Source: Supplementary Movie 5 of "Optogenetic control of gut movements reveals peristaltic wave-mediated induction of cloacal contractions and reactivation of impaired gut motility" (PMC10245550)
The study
The authors express a light-gated cation channel, ChR2(D156C) fused to mCherry, in the muscle layer of the hindgut and cloaca (the posterior opening of the gut) of chicken embryos by in ovo electroporation at E2.5. They use blue light to study gut movements and how the hindgut and cloaca interact.

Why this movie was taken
It tests the cloaca on its own. The cloaca was cut from the hindgut of an E12 embryo, rested 10 min in warm medium (38.5°C), then recorded before light (card "Isolated cloaca Pre-Photo") and during light delivery. The view is greyscale; movement is the readout. The white rod outlines the 250 µm optical fibre. Light: 470 nm, 20-ms pulses at 5 Hz for 2 s, once every minute. Frames were taken two per second; each recording lasted 10 min, but the clip may show only part. Printed clock is min:sec and may restart between sections. No scale bar is visible in the supplied frames.

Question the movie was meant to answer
How does the isolated cloaca move, if at all, before and during pulsed blue light, and when relative to the pulses?

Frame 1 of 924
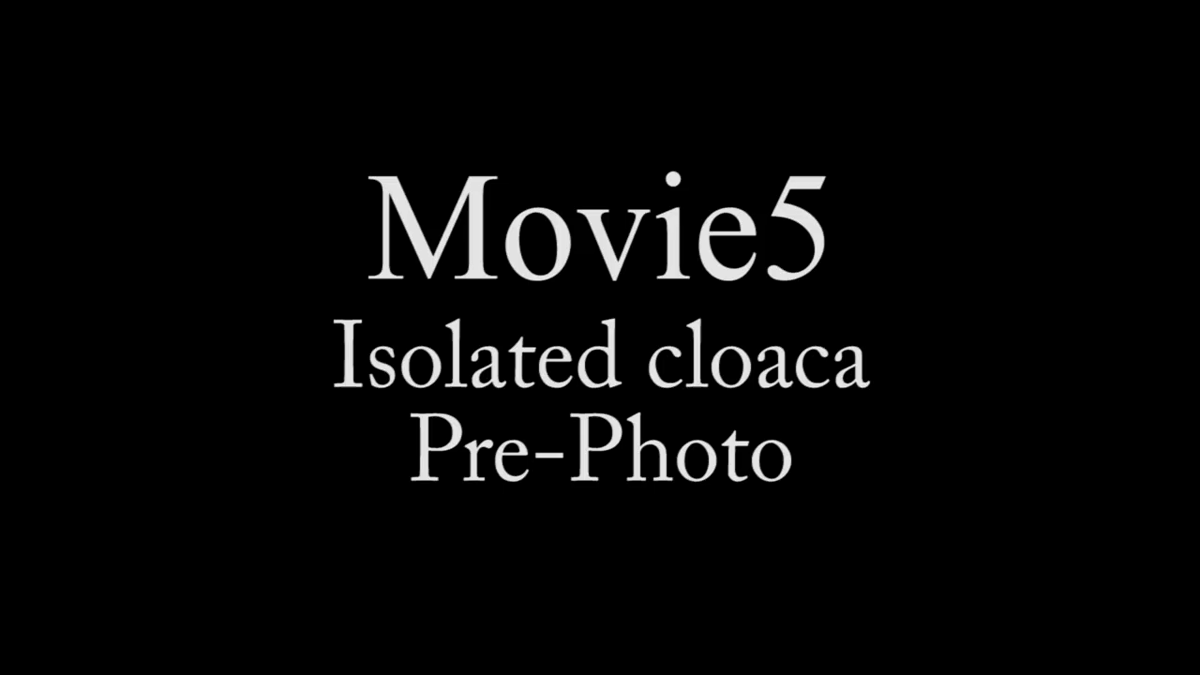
The system is the cloaca of an E12 chicken embryo, the chamber into which the hindgut, urinary and genital ducts open. Its wall has an epithelial lining, connective tissue and developing smooth muscle, with enteric neurons and probably pacemaker-like interstitial cells nearby. In embryonic gut generally, depolarised smooth muscle admits calcium through voltage-gated channels, calcium activates myosin, and gap junctions can spread the excitation; early movements are largely muscle-driven, with neural control maturing later.

Cutting away the hindgut removes its waves, mechanical pull and local nerve signals, so any movement left must arise within the cloaca itself. ChR2(D156C)-mCherry, targeted to the muscle layer, should let blue light depolarise expressing cells directly. In other work this variant closes very slowly, so depolarisation may outlast each 20-ms pulse, and contraction need not follow the 5 Hz rhythm. The pre-light recording is the baseline: spontaneous contractions there would mean that movement near a light train is not automatically evoked.

The cloaca's present state cannot be judged, because this frame is only the "Isolated cloaca Pre-Photo" card. It tells us the coming section is unstimulated; whether the tissue is quiet or contracting remains open.

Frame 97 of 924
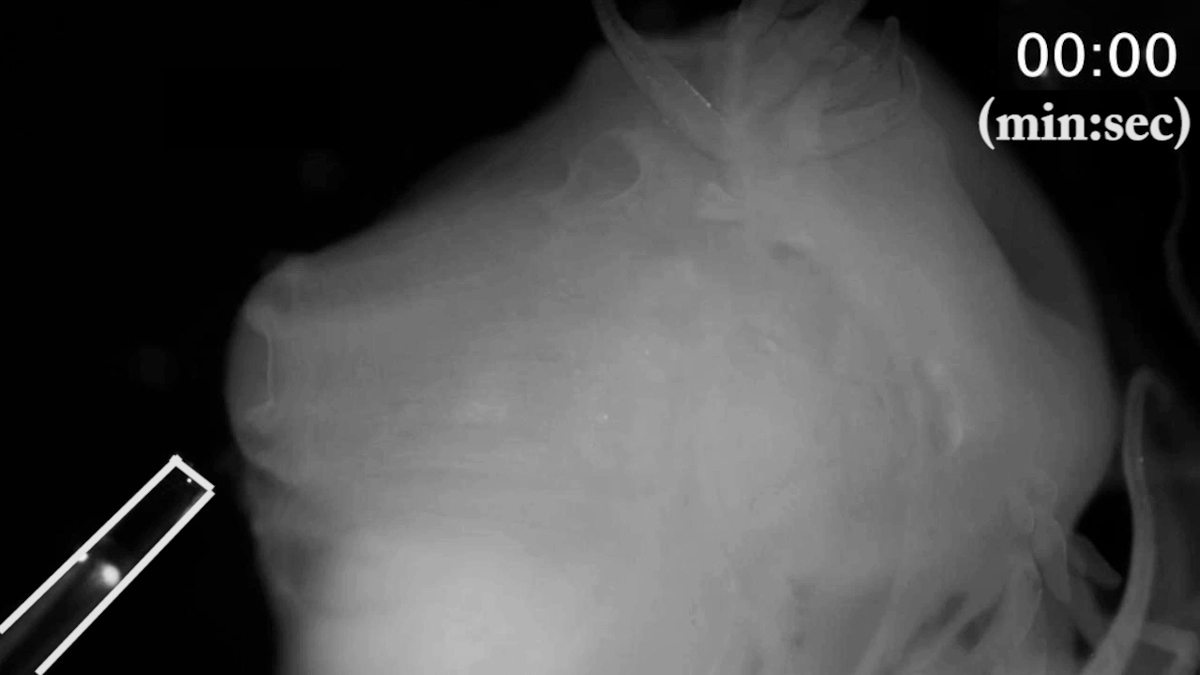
The isolated cloaca is now visible at the start of its unstimulated baseline, and this single moment gives its resting shape, not yet its activity. The chamber is broad and rounded and narrows to a blunt, rimmed end beside the fibre tip, probably the cut junction where the hindgut joined. Slender filaments around the opposite side look like embryonic feather buds, so skin and body-wall tissue near the vent probably remain attached. Their weight and stiffness could damp or redirect any pull from the muscle beneath.

Faint streaks run lengthwise from the rimmed end and may be folds or muscle bundles, but the greyscale view cannot distinguish them or show which cells carry the channel. The fibre is in place although this is the pre-light recording, so any shortening, narrowing or rim movement in this section would have to be spontaneous. Whether the muscle is relaxed or holding tone cannot be told yet.

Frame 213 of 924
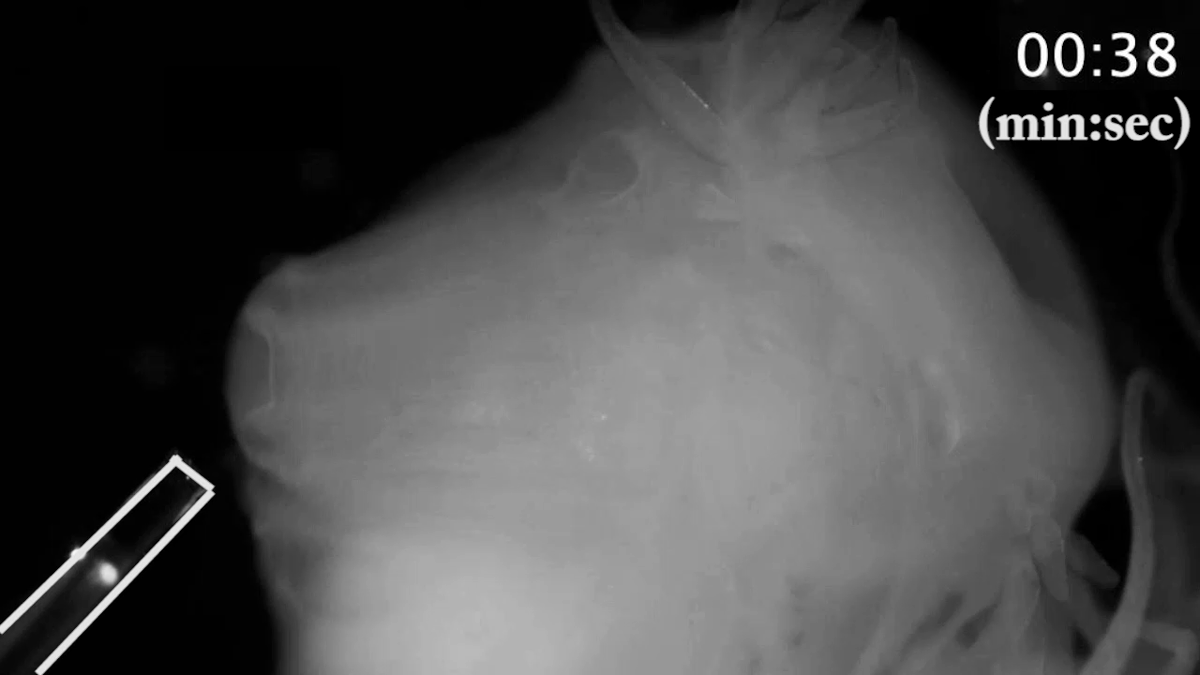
The unstimulated cloaca makes no large contraction in its first 38 s, but the rim of its cut end tightens weakly by itself. The rim's outer face draws in by roughly 10 µm at about 00:04 and by 15-20 µm at 00:22, each time easing back within several seconds, while the crease behind it shifts about 10 µm outward. The rim therefore narrows from both sides, as a ring of circular muscle would make it do, and is not simply carried by drift. The chamber neither shortens nor bulges and the feather-bud region is not tugged. The fibre's own brief shift is not a muscle response.

With the hindgut gone, a local source of excitation must remain near the cut end, probably pacemaker-like interstitial cells or smooth muscle, perhaps in a short stump of hindgut wall. Its excitation apparently stays local, or is too weak to deform the thick, skin-covered chamber; steady tone would look equally still. The baseline is thus mechanically quiet overall but not silent, so small rim movements later need not be evoked by light.

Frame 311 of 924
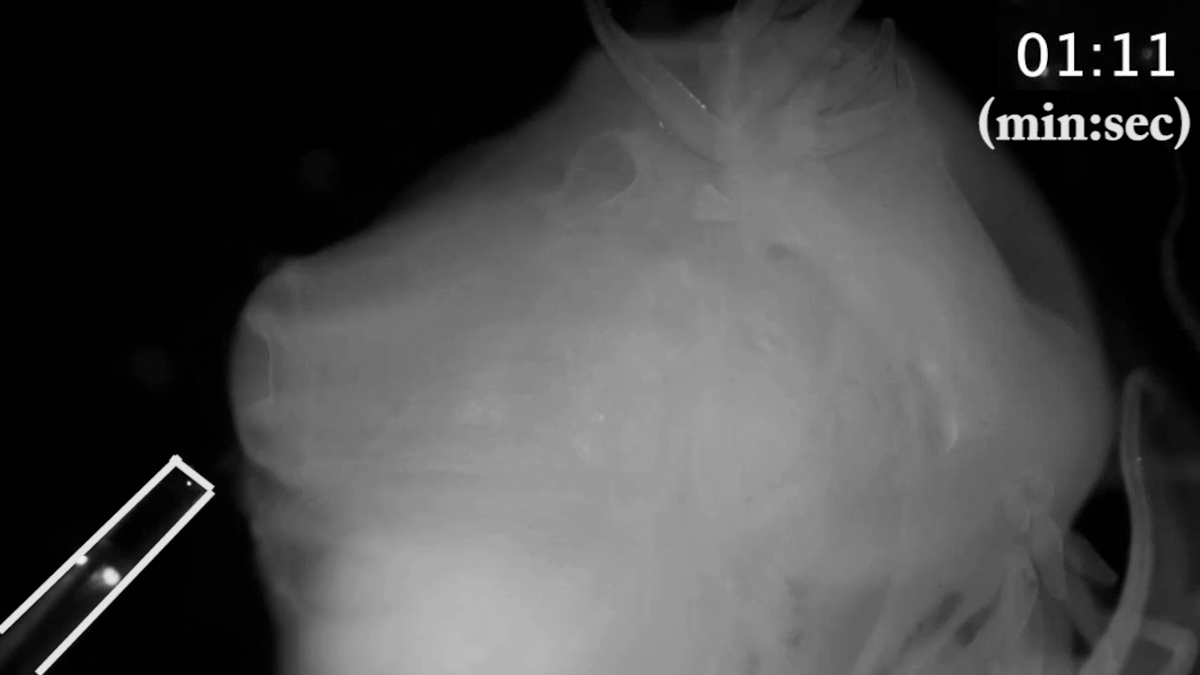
The rim of the isolated cloaca keeps tightening weakly while the chamber as a whole stays quiet through 71 s without light. A third tightening, again of about 15-20 µm, peaks near 00:45 and relaxes over several seconds; a fourth begins at about 01:09 and is still growing when this section ends. With the earlier one at 00:22, the spacing is roughly 23 s, which suggests a slow intrinsic rhythm. The chamber keeps its length and width, the feather-bearing skin is not pulled, and the fibre's slight drift is independent of the tissue.

The quiet period for large contractions is now longer than the one-minute interval planned between light trains. In other work, E12 cloacas joined to the hindgut contracted strongly about 4.6 times in 10 min and stopped doing so once cut free (PMC8874353). The present cloaca fits that picture, with only a small local rhythm left. Probably the rim's pacemaking does not recruit the chamber muscle, because coupling is weak or the rest of the wall lies below threshold. Rarer strong contractions remain possible.

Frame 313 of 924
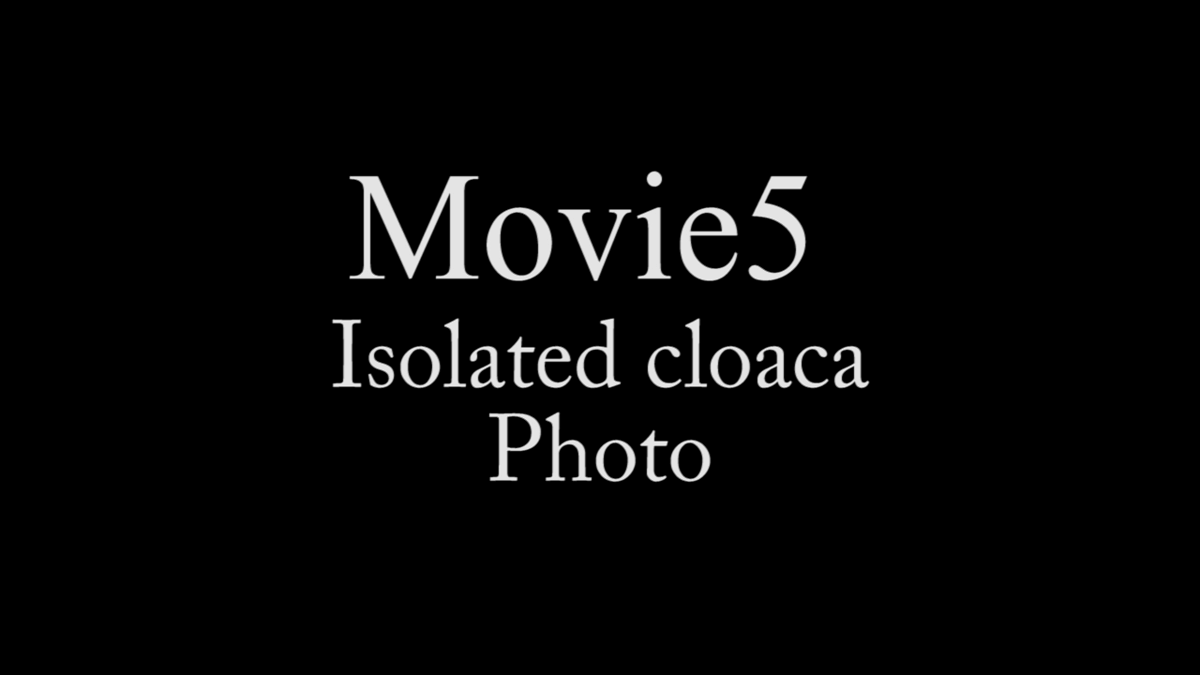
The cloaca's unstimulated section ends here with no large contraction but with a weak tightening of its rim in progress, and the "Isolated cloaca Photo" card says the next section tests the same preparation with blue light. The card shows no tissue, so it reveals nothing about the muscle's response, and the clip omits most of the 10-min baseline.

The test now shifts from whether the cloaca drives itself to whether its muscle can be driven. If enough channel-bearing cells lie within reach of the fibre, each 2-s train should let cations in and push them toward the threshold for calcium entry. A movement of the whole chamber beginning shortly after each train and returning at one-minute intervals would point to evoked contraction. A small movement confined to the rim, or one at intervals near 23 s, would fit the intrinsic activity already present. Continued stillness would be harder to read, since sparse expression, poor light penetration, weak coupling or a stiff wall could each hide excitable muscle.

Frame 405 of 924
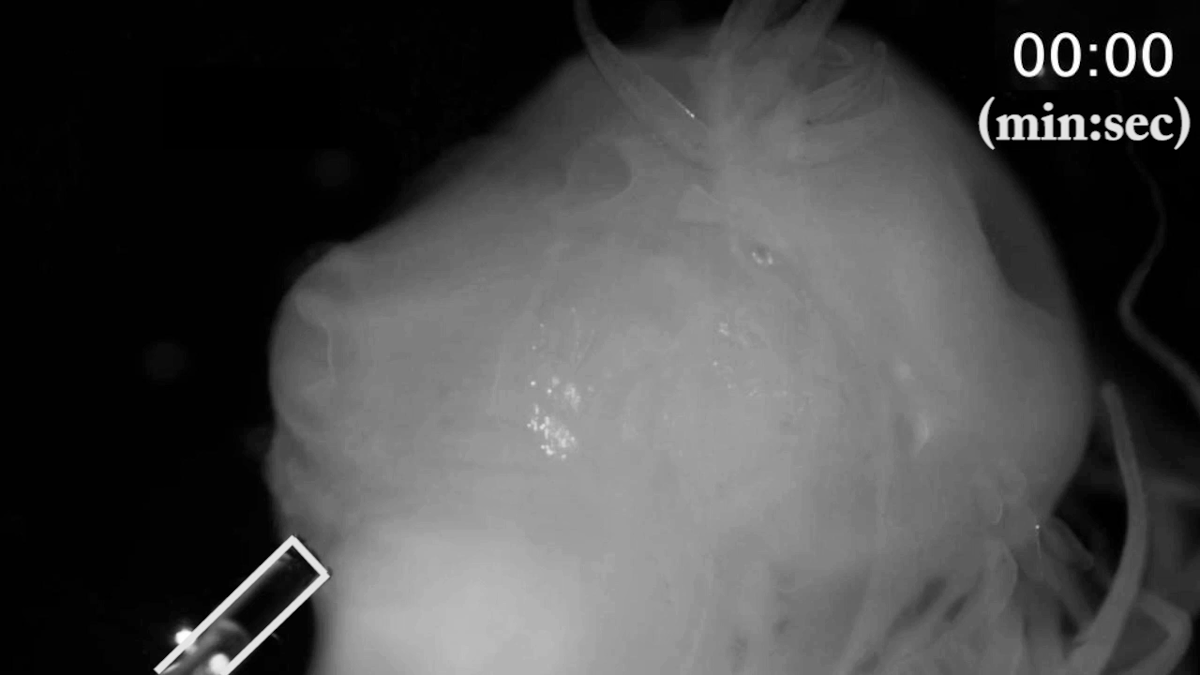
The isolated cloaca is now at 00:00 of its light recording, and this single view gives a starting shape rather than a response. The chamber is broad and rounded, its blunt, folded end is not pinched shut, and the feather-bearing skin lies over the far side. The intervening card prevents any frame-to-frame comparison of muscle movement.

The fibre tip lies against the flank just beside the folded end. If its outline is true to the 250 µm width, the tissue is roughly 4 mm or more across. Blue light scatters and is absorbed strongly in tissue, so the trains will probably excite mainly muscle near the tip. A movement of the whole chamber would then need excitation to spread between cells, or a local contraction strong enough to pull on the rest. The brighter tissue near the fibre could be scattered light or ordinary illumination, so it does not by itself mark a pulse or channel expression.

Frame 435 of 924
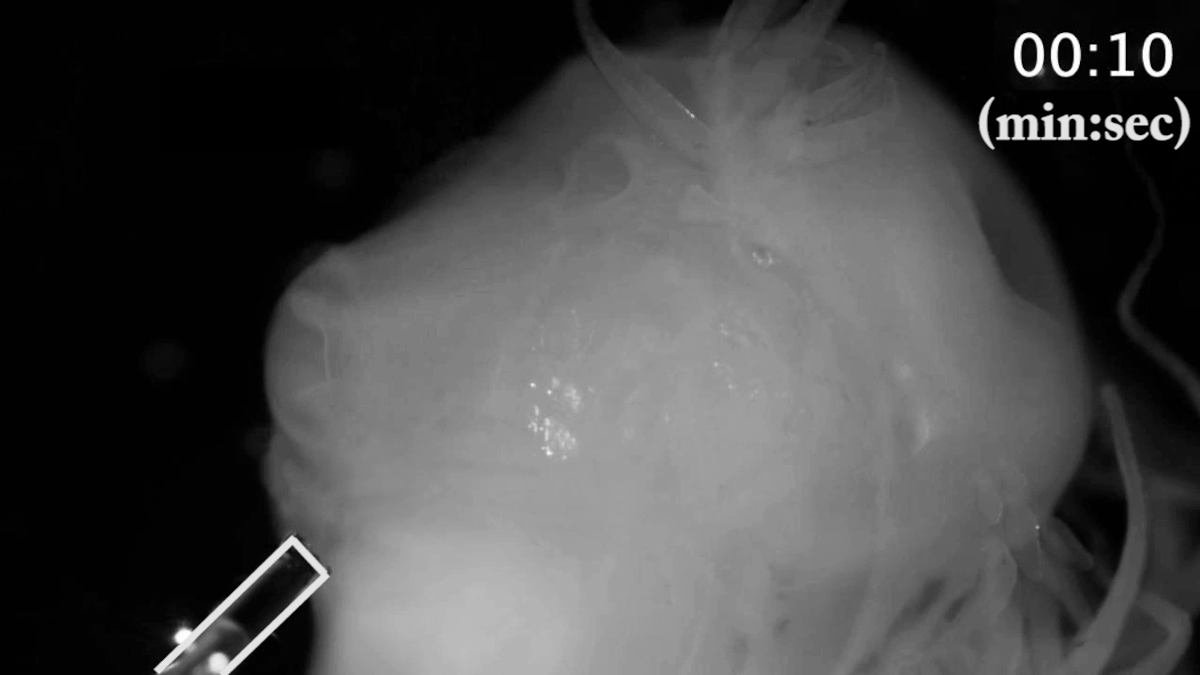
The isolated cloaca makes no strong contraction in the first 10 s of its light recording, but its folded end changes slightly. The rounded lip and the small folds beneath it creep outward, by roughly 20-30 µm if the fibre outline is to scale, and the creases become a little clearer. The creep is gradual and does not reverse, while the fibre and most of the feather-bearing skin hold position, so drift of the whole preparation is unlikely.

Muscle shortening deeper in the wall could be pushing fluid or soft tissue toward this end, or muscle around the lip could be relaxing; passive settling or a small tilt is also possible. Nothing in the frames marks a light train, so the shift cannot be called evoked. A strong twitch of muscle beside the fibre would be expected to dimple or pull the flank there, and none is seen. Whether the lip returns, and whether this recurs each minute, will be more telling.

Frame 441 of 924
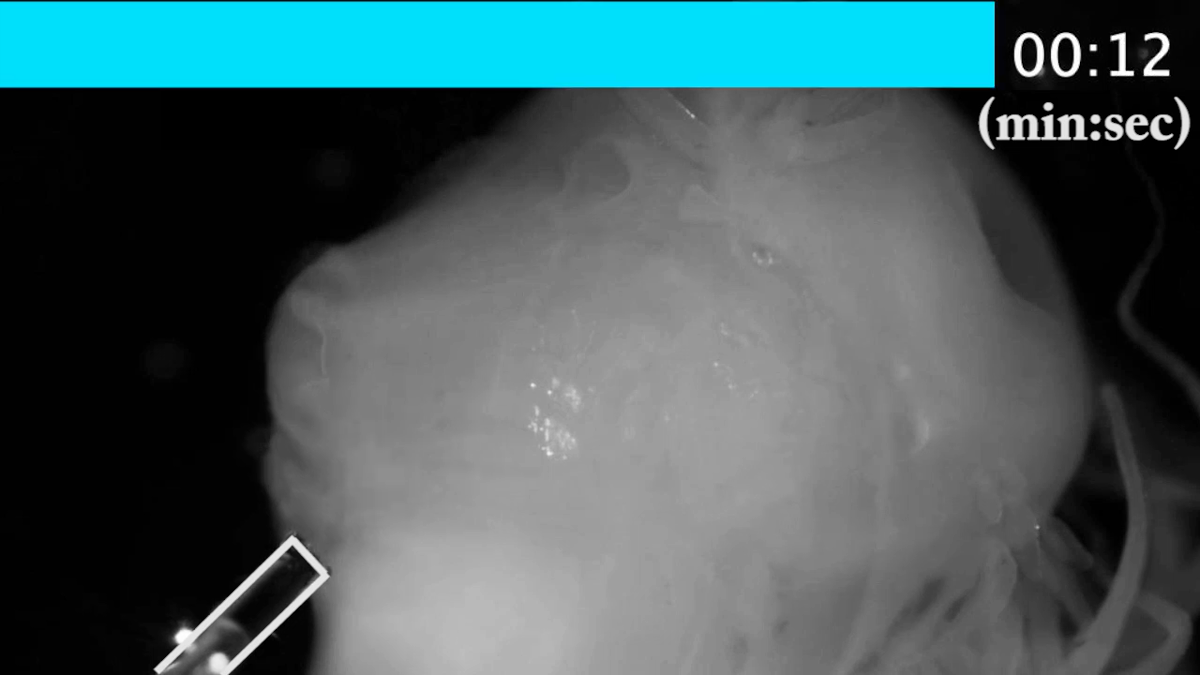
The first marked light train has now reached the isolated cloaca, and the folded end begins a very small movement late in the train. From 00:10, when the bar (presumably marking light delivery) appears, the lip holds its shape for about a second. By 00:12 the middle of its outer edge has drawn in by only about 10 µm, while the crease behind it shifts outward by some 10-15 µm and sharpens, so the lip narrows rather than the whole tissue sliding. The fibre, far wall and feather buds stay put.

This could be the start of an evoked contraction: open channels depolarise muscle, but calcium entry and myosin activation in smooth muscle take time, so a lag of a second or more is plausible. Circular muscle around the lip may be tightening. The shift has the same size and form as the weak tightenings this rim made without light, however, so it could be another of those falling within the train by chance.

The earlier outward creep preceded the marked train, so light probably did not cause it.

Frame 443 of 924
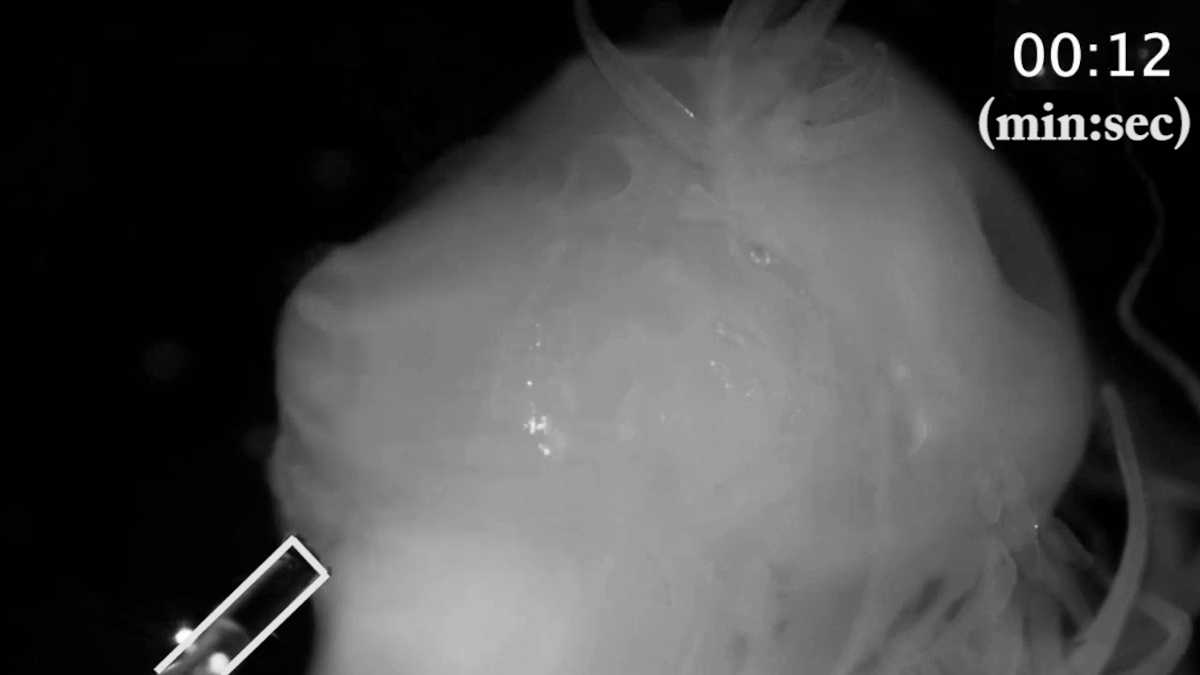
The cloaca's contraction strengthens as the first light train ends. With the bar now gone, the lip's outer face has drawn in by roughly 45 µm more in under a second, much faster than the earlier creep and already beyond the weak rim tightenings seen without light. The sharp crease behind it fades as the folds flatten, while the fibre, flank beside it and far wall hold still. The glints on the mid-chamber surface also rearrange, so the wall there has probably changed its tilt or curvature, and the shortening may reach beyond the lip.

This strengthens the case for an evoked response, and isolated cloacal muscle can evidently move strongly without the hindgut. Pull along the wall, from lengthwise fibres, now fits the retraction at least as well as the circular tightening I suggested. Continued shortening after light-off fits slow channel closure plus the lag of calcium entry and myosin activation, although a spontaneous contraction could coincide with this single train.

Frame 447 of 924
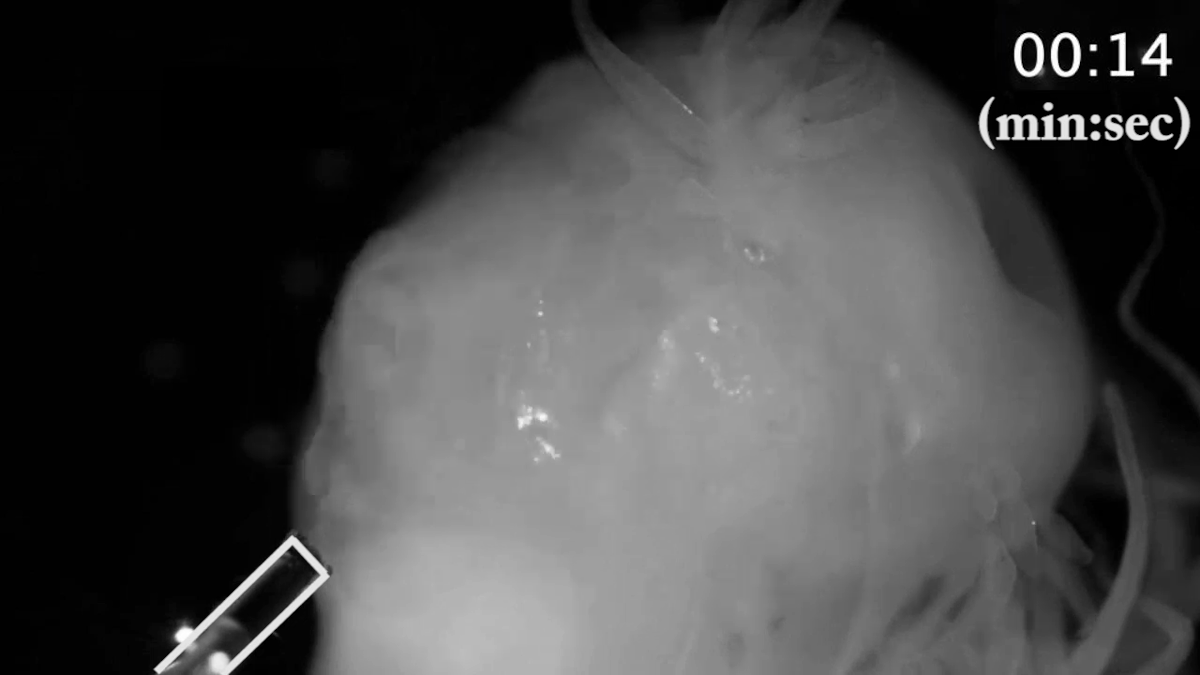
The cloaca is now in a strong contraction that keeps building for more than a second after the light train has ended. The folded end has pulled back toward the chamber by a further 250 µm or so at its upper part, but only about half that lower down near the fibre. Its blunt face now slopes, and its creases are smoothed. Mid-chamber, a furrow deepens and the surface glints spread, while the profile between lip and feather buds becomes rounder. The far wall and feather buds hold still, so this is shortening with contents or soft tissue displaced, not drift.

Involvement of the mid-chamber wall, which I had inferred only from glints, is now better supported. Lengthwise shortening probably dominates, perhaps with circular muscle forming the furrow. Because the largest movement lies away from the fibre tip, excitation has probably spread through coupled muscle, or nerves, although scattered light or mechanical pull could contribute. Slow channel closure and regenerative calcium entry could sustain the contraction in darkness; repetition is still needed to exclude coincidence.

